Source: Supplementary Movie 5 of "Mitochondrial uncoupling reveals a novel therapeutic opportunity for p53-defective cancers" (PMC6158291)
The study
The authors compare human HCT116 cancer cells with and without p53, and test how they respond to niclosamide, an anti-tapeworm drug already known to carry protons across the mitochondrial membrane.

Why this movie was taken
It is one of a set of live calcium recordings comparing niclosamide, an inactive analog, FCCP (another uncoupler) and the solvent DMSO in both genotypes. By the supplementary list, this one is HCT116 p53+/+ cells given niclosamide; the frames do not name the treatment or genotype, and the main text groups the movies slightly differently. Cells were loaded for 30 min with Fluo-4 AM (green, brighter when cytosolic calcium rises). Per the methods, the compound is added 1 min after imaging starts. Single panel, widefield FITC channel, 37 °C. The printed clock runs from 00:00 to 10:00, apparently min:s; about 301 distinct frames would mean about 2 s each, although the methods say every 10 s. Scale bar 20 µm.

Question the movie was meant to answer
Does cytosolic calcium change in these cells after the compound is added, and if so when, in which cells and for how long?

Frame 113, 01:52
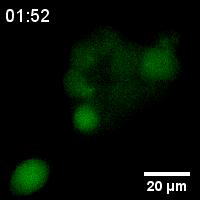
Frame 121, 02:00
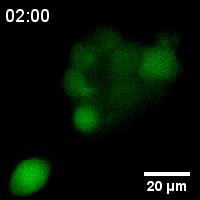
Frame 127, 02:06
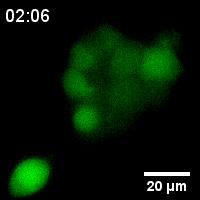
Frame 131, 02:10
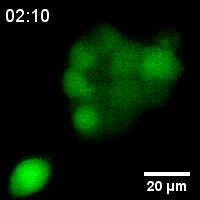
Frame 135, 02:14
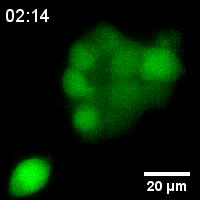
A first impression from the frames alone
One cell starts last and never recovers, while every contacting or distant cell clears its calcium. The frames show this small cell faint at baseline, late to brighten, and still bright at 10:00. By the notes it levels off near 03:04 and stays more than four times its start, while the other cells fall back to near theirs. Bleaching or lamp drift would not spare a single cell. Its brightness also does not spread to the large cell it touches. By inference it may have lost calcium extrusion or ER uptake (for example through low glycolytic ATP), opened a lasting entry route, or be an early dying cell. Rounding up or moving into focus could mimic this. If the rise is real, the same exposure gives a reversible response in most cells and a locked high-calcium state in one.

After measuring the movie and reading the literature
One small cell body stayed bright after niclosamide
After niclosamide, one of nine traced cell regions, a small cell or cell piece, brightened with its neighbours but kept about three quarters of its gain for the remaining seven minutes while the other eight faded; one dye and one example cannot prove that its calcium stayed high.

What cannot be tested comes first: one wavelength of Fluo-4, no viability dye, no z-stack and no second p53+/+ niclosamide movie. Calcium, cell damage, drug cause and mechanism are therefore all inferred.

What is seen is clear. The field shares one burst, with steepest rise at 120-132 s, then fades. One of nine traced regions, a small body above the large rounded cell, joins that burst (132 s) but keeps 92% of its gain at 300 s and 78% at the end; the other eight end between -22% and 9%. Neighbour glow, bleaching, saturation and the clipped black floor do not explain it: pixels well above the floor from the start keep 76%.

Two parts of the claim shrink. 'Starts last' is a lag of 4-6 s at the 10% level, and later levels depend on how the halo is removed. 'More than four times' is 3.8 times on the display and probably about two once the offset is restored.

Is it calcium or shape? At 300 s the body, merely dimmed, offset and shifted by a pixel, matches its baseline image almost as well as a neighbouring cell matches its own (r 0.982 against 0.985), so large reshaping is not needed while the signal is still high. But the match is poorer than for the lone cell (0.997), its top edge stays 4-5 pixels higher, and by the end a 2.5-pixel shift is needed. Width returns to near baseline, so lasting sideways swelling is not seen. I favour a compromised cell or fragment that failed to clear calcium, about 60%.

It does not repeat: 0 of 15 responding regions in three other movies keep half their gain, though that detector misses the small body here. A pixel map that does find the body finds none in those three. DMSO and analog movies do contain slower or spiky late brightening, and spots in FCCP cells keep about 40%, which count against specificity.

The paper does not discuss it. Its main figure shows this field only at 0 and 160 s. Supplementary Fig. 5a has one trace of six that stays above zero; it very probably is this field, as an average.

The nearest paper, PMC3861649, already describes irreversible calcium overload after glycolysis block, but not with an uncoupler alone. What is left as new is one object in one field: a confounded case of a known kind.

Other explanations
1. Rounding, upward movement or focus change keeps it bright at normal calcium (about 20%). For: top edge stays 4-5 pixels higher, cluster shifts about 2 pixels, late gap, 2.5-pixel end shift. Against: onset inside the burst; little reshaping at 300 s; width returns to near baseline; box signal rises about fourfold, 7,400 to 30,000, though clipping of dim light weakens that test.
2. Intact living cell with a lasting clearance or entry defect (about 10%). For: shared upstroke, slow decay. Against: tiny irregular object, n = 1, no test of mechanism.
3. Dye trapped in a compartment or debris taking up dye (about 10%). For: compact spot keeps 0.76 of its gain, and compact spots in FCCP movies M3 and M7 keep about 0.4. Against: the body outside the spot also stays raised, 15.5 to 58.9.
Rejected: bleaching or lamp drift, neighbour halo, saturation, duplicate frames.

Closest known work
PMC3861649 (opened), nearest: in pancreatic cancer cells, glycolysis block gives irreversible cytosolic calcium overload within minutes and later death, attributed to ATP loss and PMCA failure; the uncoupler CCCP alone left resting calcium low. Same: irreversible calcium rise as a known cell state. Differs: averages, Fura-2, other cells and drug; it speaks against an uncoupler alone doing this. Left as new: only one object out of nine regions diverging under one niclosamide exposure.
PMC7114799 (opened): PFKFB3 inhibition causes calcium overload through PMCA; no single outlier under an uncoupler.
PMC4156068 (opened): irreversible overload, ATP depletion and necrosis in acinar cells given palmitoleic acid.
PMC7817837 (opened): calcium is higher in expanding blebs of DLD1 cells; ionophore or thapsigargin enlarges blebs. Those blebs cycle; this body persists.
PMC4598988, PMC5761718 (abstracts only): PMCA, glycolytic ATP and cell death.
PMC3524081 (abstract only): extruding hair cells have very high Fluo-4.
PMC6158291 (source, opened).

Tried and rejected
Halo subtraction on two sides: persistence survives; half-rise becomes 144 or 154 s depending on the halo chosen, so the lag is not robust. Fixed-threshold area (190 to 515 pixels above 15): brightness alone enlarges it. Own-half-level outlines of recovering cells also grow at the burst and shrink back (lone 631, 904, 686 pixels; round left 443, 761, 343), so growth during the burst is partly a display effect; my earlier 'swelled' is withdrawn as a lasting sideways change. Offset from Fig. 5a's pooled 0.85: set aside because experiments are pooled. Automatic region count: useful for cell-sized regions, but it misses the known small body. Niclosamide and uncoupler single-cell searches found no match.

